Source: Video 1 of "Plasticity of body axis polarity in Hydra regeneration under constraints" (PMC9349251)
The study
The authors cut rings of tissue from the body column of Hydra, fuse two rings from separate animals in chosen orientations, and film them to test how the original polarity and position of the tissue, and its structure, bear on the body axis of the regenerating animal.

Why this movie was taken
It is an example of the head-to-head configuration, in which the originally head-facing sides of the two rings are joined and the originally foot-facing sides are the free ends. The rings were held on a wire for about 6-8 h to adhere, then released and filmed. The animals are Hydra vulgaris (AEP) expressing lifeact-GFP in the ectoderm, but that signal is not described as part of this movie. Left: bright-field. Right: epifluorescence, with one ring in green (Alexa Fluor 647 dextran) and the other in magenta (Texas Red dextran); the colours only mark which ring the tissue came from. (The supplementary legend gives the panels the other way round.) Clock: hours:min after excision, 08:30 to 44:30, about 15 min per frame. Scale bar 200 µm.

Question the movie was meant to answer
How does the shape of the doublet change over time, and which body structures, if any, form where relative to the two labelled tissues?

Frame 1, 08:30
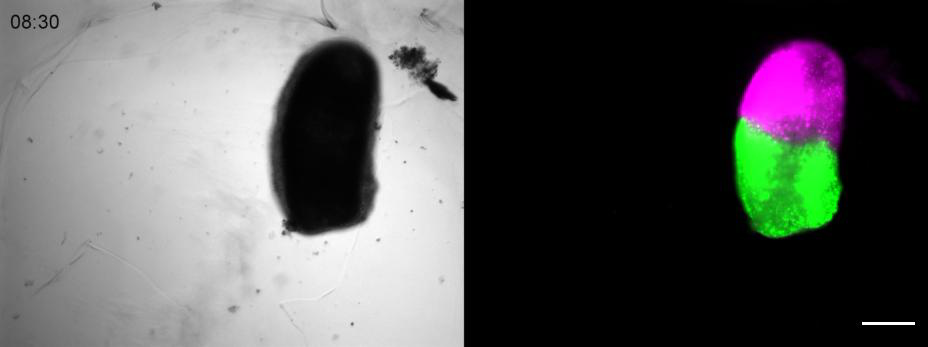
The doublet is now one continuous piece of tissue about 0.75 mm long, with the two rings adhering along their originally head-facing edges. A sharp boundary between the Texas Red and Alexa 647 halves shows that the epithelial cells have hardly mixed, so each half still reports its ring of origin, despite patchy labelling.

Hydra's body wall is two epithelial layers, ectoderm and endoderm, on a shared matrix, the mesoglea. The paler rim around the opaque core is probably ectoderm over denser endoderm. From other work, ectodermal actin fibres run along the body axis and endodermal ones around it (PMC11925399). Cut tissue normally remembers its polarity: Wnt genes switch on at both kinds of wound but become restricted to head-facing ones by about 8 h (PMC8049744), and a foot forms at the other end.

Here that memory faces a conflict. The head-facing edges are buried at the junction, while both free ends are foot-facing wounds. The tissue could build a head at the junction with feet at both ends, or override its polarity and put a head at one end.

The Texas Red end is smoothly rounded, suggesting closure; the Alexa 647 end is blunter, with a few clumps that may be shed cells, so its sealing is less certain. Neither half has visible tentacles, a mouth cone or a foot, so no axis has yet shown itself.

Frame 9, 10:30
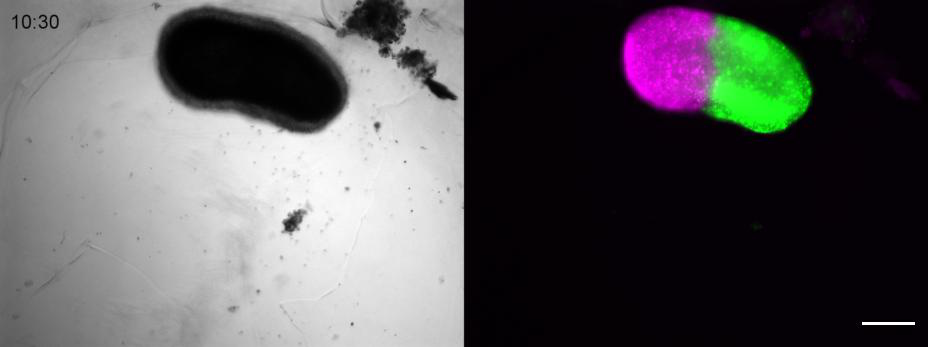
The doublet has probably squeezed out part of its cavity contents and is behaving as one contractile body. By 08:45 it had lengthened to nearly 0.9 mm, narrowed and bent, and a clump with specks of both dyes had appeared beside the Texas Red end. Its volume, estimated from the outline, fell by at least a tenth in that step, which favours expulsion from the shared cavity over drifting debris. My earlier suggestion that this end had closed was therefore premature.

The body then contracted to a stout shape about 0.6 mm long at 10:00, re-extended past 0.8 mm by 10:15 and is about 0.75 mm now, so these are reversible contractions rather than growth. Ectodermal fibres along the axis probably shorten it and endodermal circular fibres lengthen it. It has also swung and seemingly rolled, bringing differently labelled faces into view, so brightness shifts within each half need not mean dye loss or cell migration.

The Alexa 647 end has dropped its clump and rounded, and a pale, probably ectodermal rim now encircles both ends, consistent with sealing. The junction remains sharp, with little mixing, and neither it nor either end shows head or foot structures.

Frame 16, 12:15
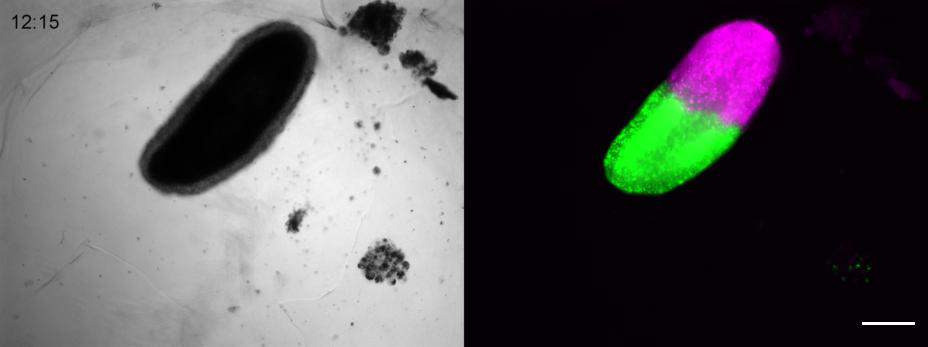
The doublet went through two cycles of stretch and recoil, and apparently voided material from its Alexa 647 end on the second. It lengthened from about 0.75 to 0.96 mm by 11:00, contracted to about 0.65 mm at 11:15, thinned and stretched to nearly 1.1 mm at 11:30, then shortened again within 15 minutes, all too fast for growth. Endodermal circular fibres probably squeezed it out and ectodermal longitudinal fibres pulled it back. The body kinked near the junction, perhaps because fibres there are not yet well connected, but the graft held and its boundary stayed sharp.

At full stretch, a cluster of rounded bodies with specks of both dyes lay against the Alexa 647 tip, and stayed behind when the tissue recoiled. The estimated volume fell by about a fifth as it appeared and did not return on recoil, so fluid and dead cells were probably expelled from a cavity shared by both rings. My reading of the pale rim as a sign of sealing was therefore too confident: this end had remained open or reopened under pressure.

The doublet has since swung round, still with smooth ends and no head or foot structures.

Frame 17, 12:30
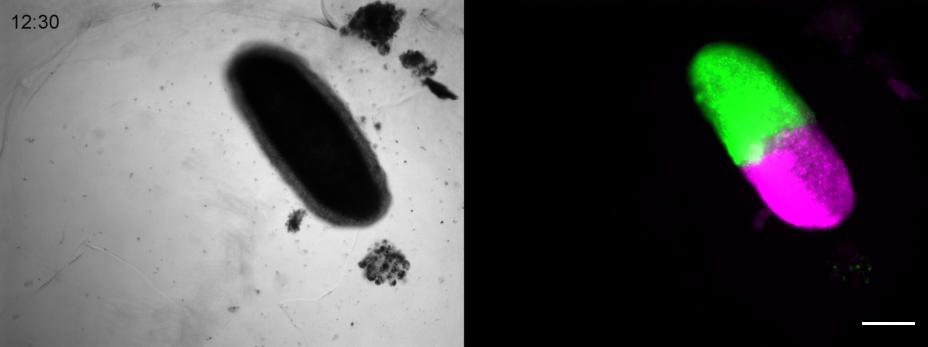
The doublet has turned and rolled as a single body with little net change in shape. It is still a straight, smooth cylinder about 0.85 mm long, and its Texas Red and Alexa 647 ends have swung round together by roughly a quarter turn or more. The nearby cell clumps barely moved, so bulk flow is less likely than uneven ectodermal and endodermal contractions pushing the tissue about between frames, although settled clumps might simply be stuck.

The roll exposes a heavily labelled strip along one side of the Texas Red half, probably uneven dye loading rather than a new structure. On that side, a small patch at the junction shows both dyes. It could be overlapping tissue layers seen through one another, or limited local mixing; elsewhere the two halves still meet abruptly.

No fresh material has been expelled, but one quiet interval cannot show that the ends are sealed. Neither the junction nor either tip shows a tentacle bud, mouth cone or foot, so the polarity conflict has no visible outcome yet.

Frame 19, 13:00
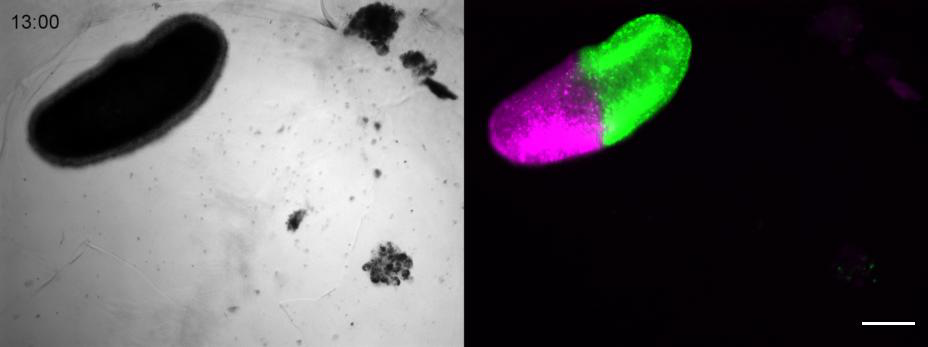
The doublet is bending as well as turning, so the body wall is probably contracting unevenly. Its length stays near 0.85 mm, but a shallow notch now dents one flank just on the Alexa 647 side of the junction and the opposite flank bows out. Ectodermal longitudinal fibres may be shortening more on the notched side, or the graft may be a mechanically weak hinge. A notch in one frame cannot be called a lasting constriction.

Most of the movement comes after 12:45, when the doublet swings through more than 90° and shifts by over half a millimetre. The settled clumps hold their places, again favouring self-propulsion, though a current too weak to move them is possible.

Rolling exposes a weakly labelled strip between two bright bands in the Alexa 647 half, consistent with uneven loading. The newly visible junction is abrupt, so the two-dye patch was at most local. There is no clear new expulsion, and neither head nor foot structures are visible.

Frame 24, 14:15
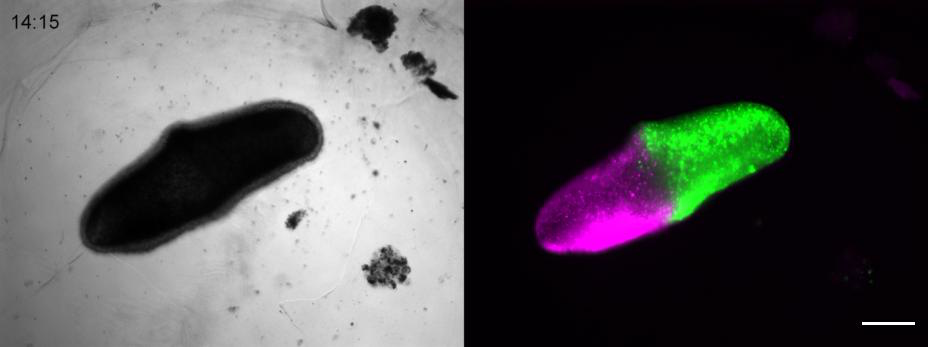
The doublet is cycling vigorously between contraction and extension, still as one body. It stays near 0.9 mm until 13:15, appears only about 0.4 mm along its axis and wider than long at 13:30, re-extends by 13:45, shortens again by 14:00, and reaches about 1.0 mm at 14:15. Tilting may exaggerate the short phases, but the accompanying widening points to real shortening, probably by ectodermal longitudinal fibres, with endodermal circular fibres extending the body again.

In each extended phase the halves taper while the junction stays widest, leaving angular shoulders. The notch was therefore transient, not a lasting constriction. Perhaps circular fibres constrict poorly across the graft; an early head-forming swelling there cannot be excluded, but the shoulders vary with contraction and show no tentacles or mouth cone.

The boundary survives without broad mixing. No fresh clump appears despite strong squeezing, which modestly favours sealed ends. Neither end shows a foot.

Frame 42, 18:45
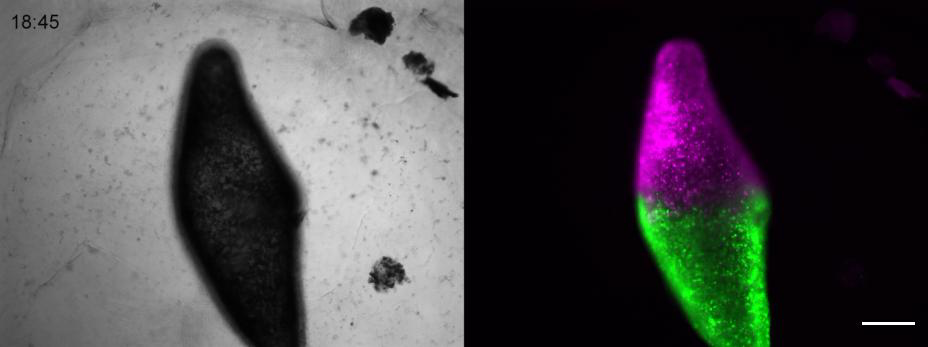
The doublet is filling like a hollow, closed body while its muscles keep working. It reaches about 1.3 mm at 15:00, about 1.65 mm at 16:00 and 1.5 mm at 18:00, and by 18:45, with its Alexa 647 end out of view, the junction region has widened from about 0.38 to 0.49 mm. Length and width grow together and the estimated volume rises by more than half, which squeezing alone cannot do, so the cavity has probably taken up fluid. The more translucent centre fits a stretched, thinner wall. Hydra cells pump surplus water into a closed cavity and stretch the tissue (PMC8664257), so this supports sealed ends.

Twice, at 14:45 and 18:30, the body appears as a near-round ball and is long again 15 minutes later. The first is about 0.6 mm across, the second about 0.75 by 0.65 mm and still translucent, so longitudinal muscle probably shortened it without emptying it; a tilted view may exaggerate this.

Both halves now taper, but neither tip is recognisably a foot. I earlier treated the junction shoulders as varying with contraction, but one recurs in every extended phase, on the flank opposite the bright Texas Red strip. It may be an early head-forming site or a mismatch in the graft. The dark speck there is probably the settled clump beneath the body, not a tentacle. A few two-dye specks border the otherwise clear boundary.

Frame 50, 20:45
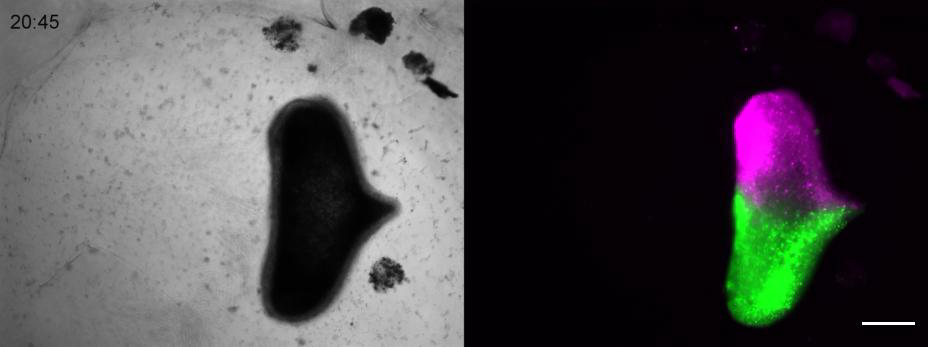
The doublet has burst, lost its inflation and is building an outgrowth at the graft junction. Between 19:00 and 19:15 it shrinks from well over 1 mm to about 0.9 mm, narrows and turns opaque, losing roughly 45% of its estimated volume, while a clump with specks of Texas Red and some of both dyes appears beside the Texas Red tip. Cavity fluid and debris probably burst out there, letting the wall recoil and thicken. The seal I inferred therefore held pressure only temporarily. Regenerating Hydra spheroids show the same cycle of filling, rupture and collapse (PMC8664257).

The persistent shoulder outlasts this deflation, so it is not simply a product of inflation. It is a rounded bump at 19:45, leaves the profile at 20:00 when the body rolls, is a low shoulder at 20:15, stands out again at 20:30 and is a pointed cone, roughly 150 µm long, by 20:45. Body shortening may have sharpened it. Both rings contribute, meeting near its tip, so the joined head-facing edges are probably founding a new axis there, perhaps a head, although no tentacles or mouth confirm it. Neither free end shows a definite foot.

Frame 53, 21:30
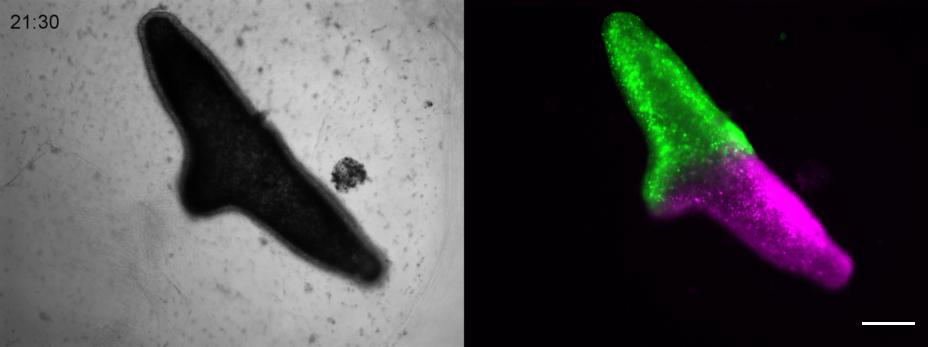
The doublet is extending and contracting as one muscular body, and the outgrowth at the graft survives the whole cycle. It lengthens from about 0.85 mm to 1.3 mm by 21:30, thinning toward both ends. At 21:15 it is over 1.4 mm long in bright-field yet only about 0.9 mm in fluorescence, so it changed length strongly between the two exposures. This is far too fast for growth and shows vigorous longitudinal muscle action across the graft. It then swings round by roughly 100°; the settled clumps shift together, so the field was probably recentred.

The sharp cone persists at 21:00 but is a blunt lobe by 21:30, so contraction probably helped to sharpen it. Both rings still meet near its tip, which keeps a new axis at the joined head-facing edges likely, without tentacles or a mouth. The tuft on the opposite flank matches a settled clump, not a second outgrowth. The Texas Red tip looks narrow and knob-like, but one frame cannot establish a foot.

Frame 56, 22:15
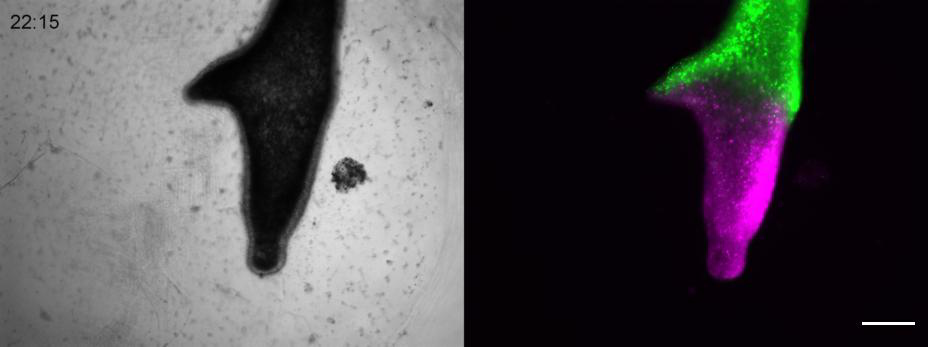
The head-to-head junction is keeping its outgrowth and drawing it into a longer, tapered cone. A low shoulder at 21:45, probably foreshortened as the body rolled, it is a cone with a narrow tip by 22:00 and projects roughly 200 µm by 22:15. The Texas Red half is stretched to over 0.7 mm at 22:00, then shortens to about 0.6 mm, so the cone can be sharp without body shortening, which weakens my view that contraction sharpened it; its own muscle activity may still alter its shape.

A pale, probably ectodermal rim wraps the tip. Alexa 647 tissue forms one flank and Texas Red tissue the other, and both reach the point. This strengthens the case for a shared new axis at the head-facing edges. It could be an early head or a single tentacle, and neither can be identified yet.

The Texas Red tip again narrows to a peg, fitting early foot formation at a foot-facing end, although it looked blunt at 21:45. The Alexa 647 tip is out of view.

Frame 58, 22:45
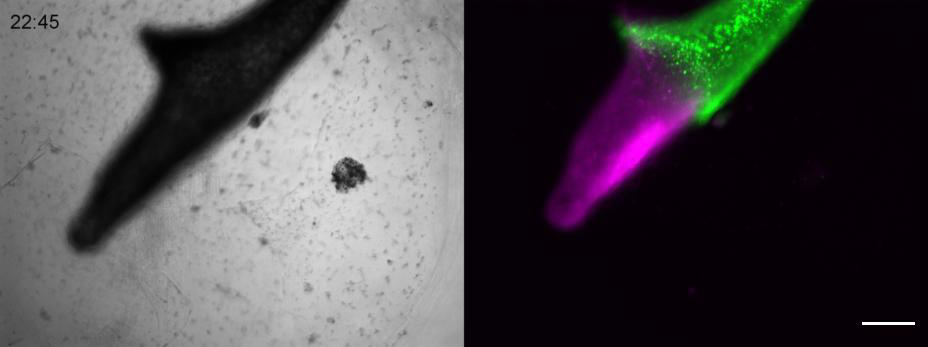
The outgrowth at the head-to-head graft is staying the same size while the body moves around it, so it is now a lasting part of the anatomy. Most of the movement comes before 22:30, when the doublet swings roughly 40° without a large change in the Texas Red half's length. By 22:45 the body has blurred while the settled clumps stay sharp, so its muscles have probably lifted it off the bottom.

Throughout, the cone projects about 200 µm, with both rings supplying its flanks. A faint Texas Red wisp now extends just past the Alexa 647 tissue at its tip. It could be an emerging second process, or simply defocus or movement between exposures.

The peg on the Texas Red tip flattens into a smooth taper at 22:30 and is only slightly necked at 22:45, so it is partly muscular and weak evidence for a foot. The speck beside the opposite flank was probably uncovered as the body moved, rather than freshly expelled.

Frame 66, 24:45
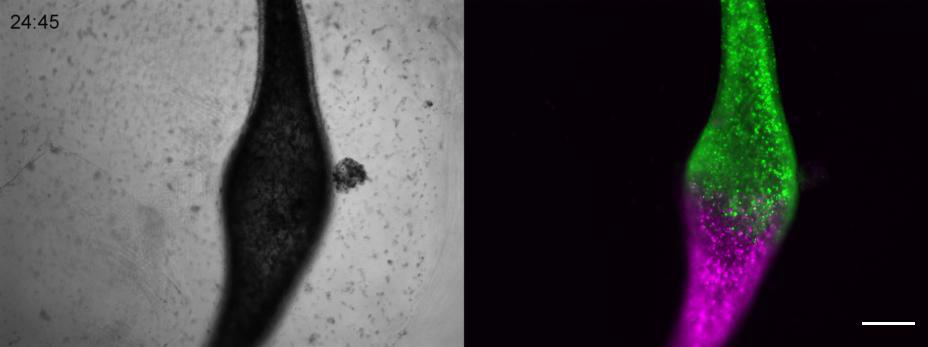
The doublet keeps its outgrowth at the head-to-head junction, then rolls and stretches so that the outgrowth leaves the profile. The outgrowth narrows to a small peg by 23:30, is a blunter, hooked lobe at 23:45, and is still a rounded projection at 24:30. These swings within 15 minutes suggest muscle action and changing view rather than growth. Texas Red specks reach the tip again at 23:15 and lie in the peg with Alexa 647 specks at 23:30, so the wisp I noted was probably real Texas Red tissue at a shared tip, displaced by motion, rather than a second process. At 23:45 Alexa 647 tissue dominates the lobe, with Texas Red tissue along its other flank.

By 24:45 the outgrowth probably points toward or away from the viewer; its absence from the outline is not evidence of regression. The body spans more than 1.3 mm, with a slender Alexa 647 half and a junction about twice as wide. Intermingled specks there could be overlapping walls or limited mixing. The Texas Red tip kept changing shape before leaving view, so a foot remains unproven, as do tentacles and a mouth.

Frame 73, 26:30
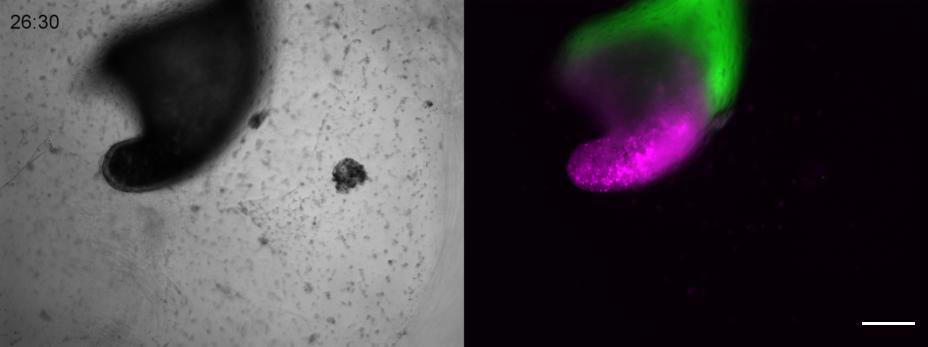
The head-to-head junction keeps its outgrowth, which now shows a narrower process at its tip, while the body refills. The outgrowth is a blunt shoulder at 25:00 and 25:15, but at 25:30 it is a broad cone ending in a stub roughly 100 µm long. Both rings form the cone's flanks and meet near this stub, which could be an early tentacle or the drawn-out tip of a head cone. Only one frame shows it sharply, so lasting growth is unproven. The outgrowth's return to profile confirms that rolling, not regression, hid it at 24:45. The middle of the body is broader and more translucent by 25:45 to 26:15 than at 22:45, as if the cavity has taken up fluid again since the collapse at 19:15.

Muscles shorten the Texas Red half to a small peg by 26:00, extend it by 26:15 and bend it again by 26:30. Its tip is smooth and rimmed throughout, consistent with sealing. In the last 15 minutes the tip stays nearly in place and in focus while the blurred junction swings and probably lifts. This could be brief foot-like adhesion or simple contact with the bottom. It had moved freely before, so a foot remains unproven.

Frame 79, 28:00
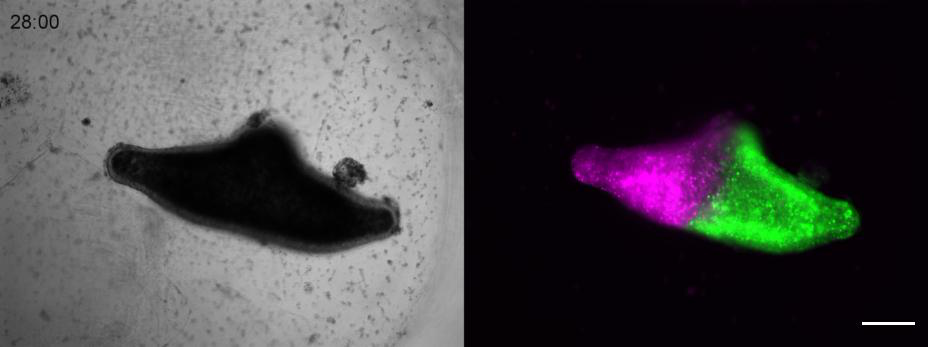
The Texas Red end is probably now working as a foot. Its small, rimmed tip stays within roughly 50 µm of one spot while the body swings to and fro through about 90°, and it is still there at 28:00. The 27:45 ball, with Texas Red tissue partly ringed by Alexa 647, is probably the doublet contracted and standing on that tip. Repeated pivoting argues against the simple contact I considered earlier, and fits basal-disc adhesion at an originally foot-facing edge. The Alexa 647 tip tapers to a similar knob, but shifts position and shows no anchoring.

The body also collapses a second time. It is broad and translucent at 27:15, about 0.56 mm across the middle, but narrow and opaque by 27:30, and stays slim at 28:00 at a similar 1.1 mm length. A fresh, granular clump lies just beyond the tip of the junction outgrowth at 27:30. Cavity contents therefore probably left through the outgrowth, by rupture or through an early mouth, rather than through a free end as before; no opening is visible.

The outgrowth persists at the junction, with both rings in its flanks. The tuft at its tip matches a settled clump, so it is no tentacle.

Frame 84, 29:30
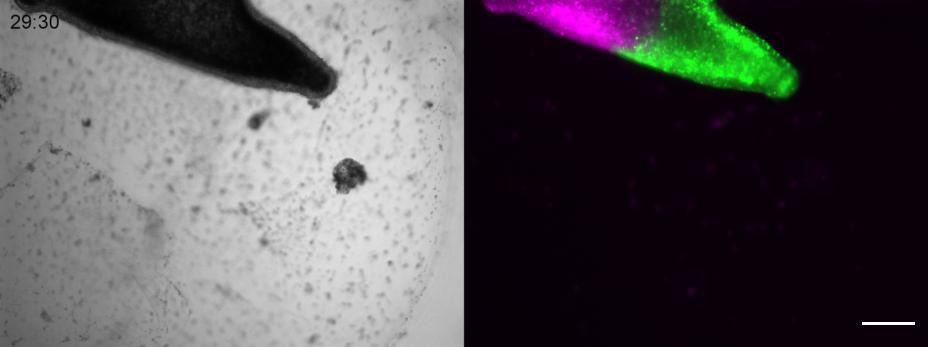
The Texas Red end is working as a temporary holdfast. Its tip creeps only about 100 µm up to 29:15 while the body lifts, flips so the outgrowth faces the other way, and lengthens to about 1.4 mm. By 29:30 the whole doublet has moved and this tip has travelled several hundred micrometres, so it has let go. Live Hydra glue themselves down with basal-disc secretions and repeatedly detach and reattach (PMC9589958), so this still fits a foot. The Alexa 647 tip swings freely, but a small clump clings to it, perhaps on sticky basal-disc secretion.

The outgrowth carries a thin, pale process from 28:45 to 29:15, which moves with the body and includes faint Texas Red tissue, as the tip did at 23:15 and 23:30. It could be a tentacle or a drawn-out head cone. The fine granules near where the body had lain were already on the bottom hours earlier, so they do not show expulsion through a mouth.

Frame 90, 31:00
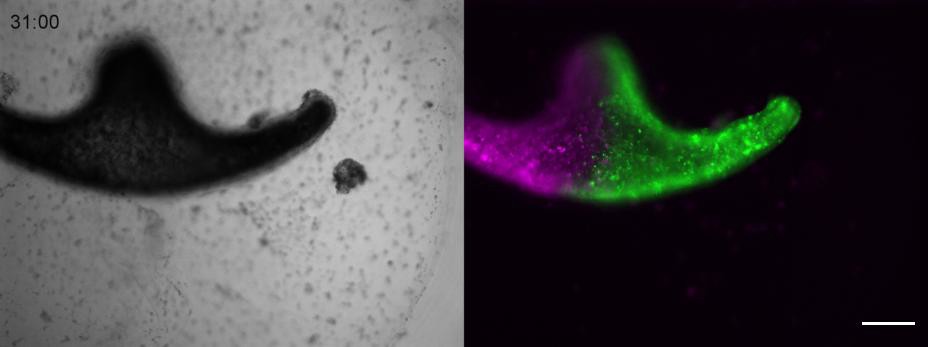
The Alexa 647 end is now acting as the holdfast, and the doublet is pivoting around it. Its tip stays within roughly 100 µm of one spot while the Texas Red end swings across several hundred micrometres and out of view. I had called the Alexa 647 tip unanchored, but both foot-facing ends have now gripped in turn, and both show a rimmed knob at 30:15 to 30:30. This favours a foot at each end, with attachment and release alternating.

The junction outgrowth stands out as a broad third arm, most fully in view at 31:00. It rises about 250 to 300 µm above the flanks and is nearly as wide, too stout for a single tentacle. The ring boundary runs up into it, so both head-facing edges probably share one new axis at right angles to the old ones. Its tip is blurred, probably lifted off the bottom, so the earlier process cannot be judged and no mouth or tentacles are visible.

The bump on the Alexa 647 flank matches a settled clump, not a bud.

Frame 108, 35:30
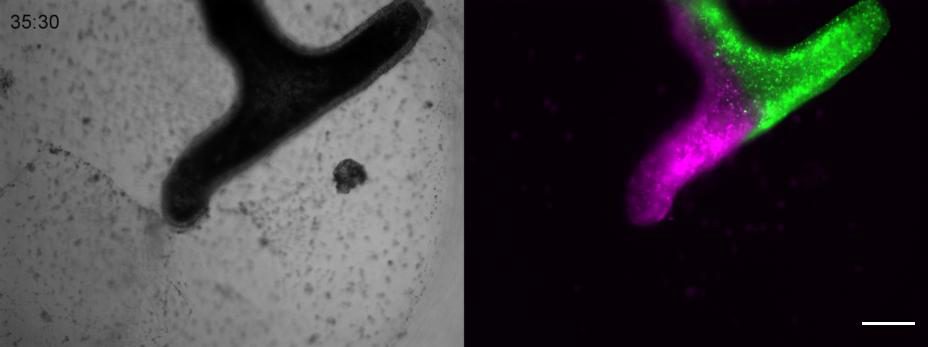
The doublet is walking on its two ends, and the junction arm is growing thin processes as a head would. The Alexa 647 tip stays within about 50 µm of its spot through 33:30, even when the whole body contracts to about 0.85 mm at 32:15 and the Texas Red end is drawn in. By 34:00 it has let go and curled, and the Texas Red tip, small and rimmed, is in focus on the bottom while the body lifts. That tip then creeps only about 100 µm to 35:30 as the other arms swing. This second exchange of grip strengthens the case for working basal discs at both foot-facing ends.

The body deflates between 31:15 and 31:30, from a broad, translucent middle to a slim, opaque tube, and stays slim afterwards. No fresh debris shows where the fluid left; an opening in the arm is possible.

The arm reaches about 400 µm by 34:45, up from 250 to 300 µm, though muscular extension may account for part of the gain. From 31:30 to 33:15 it repeatedly narrows to a point above shoulders. At 34:30 a thin process over 200 µm long leaves its far corner, and at 35:00 and 35:15 short pegs and a blurred strand stand at the corners, so these are probably tentacles around a mouth cone. Both rings supply the arm. A few Alexa 647 specks lie within Texas Red tissue near the boundary, from slight mixing or overlapping walls.

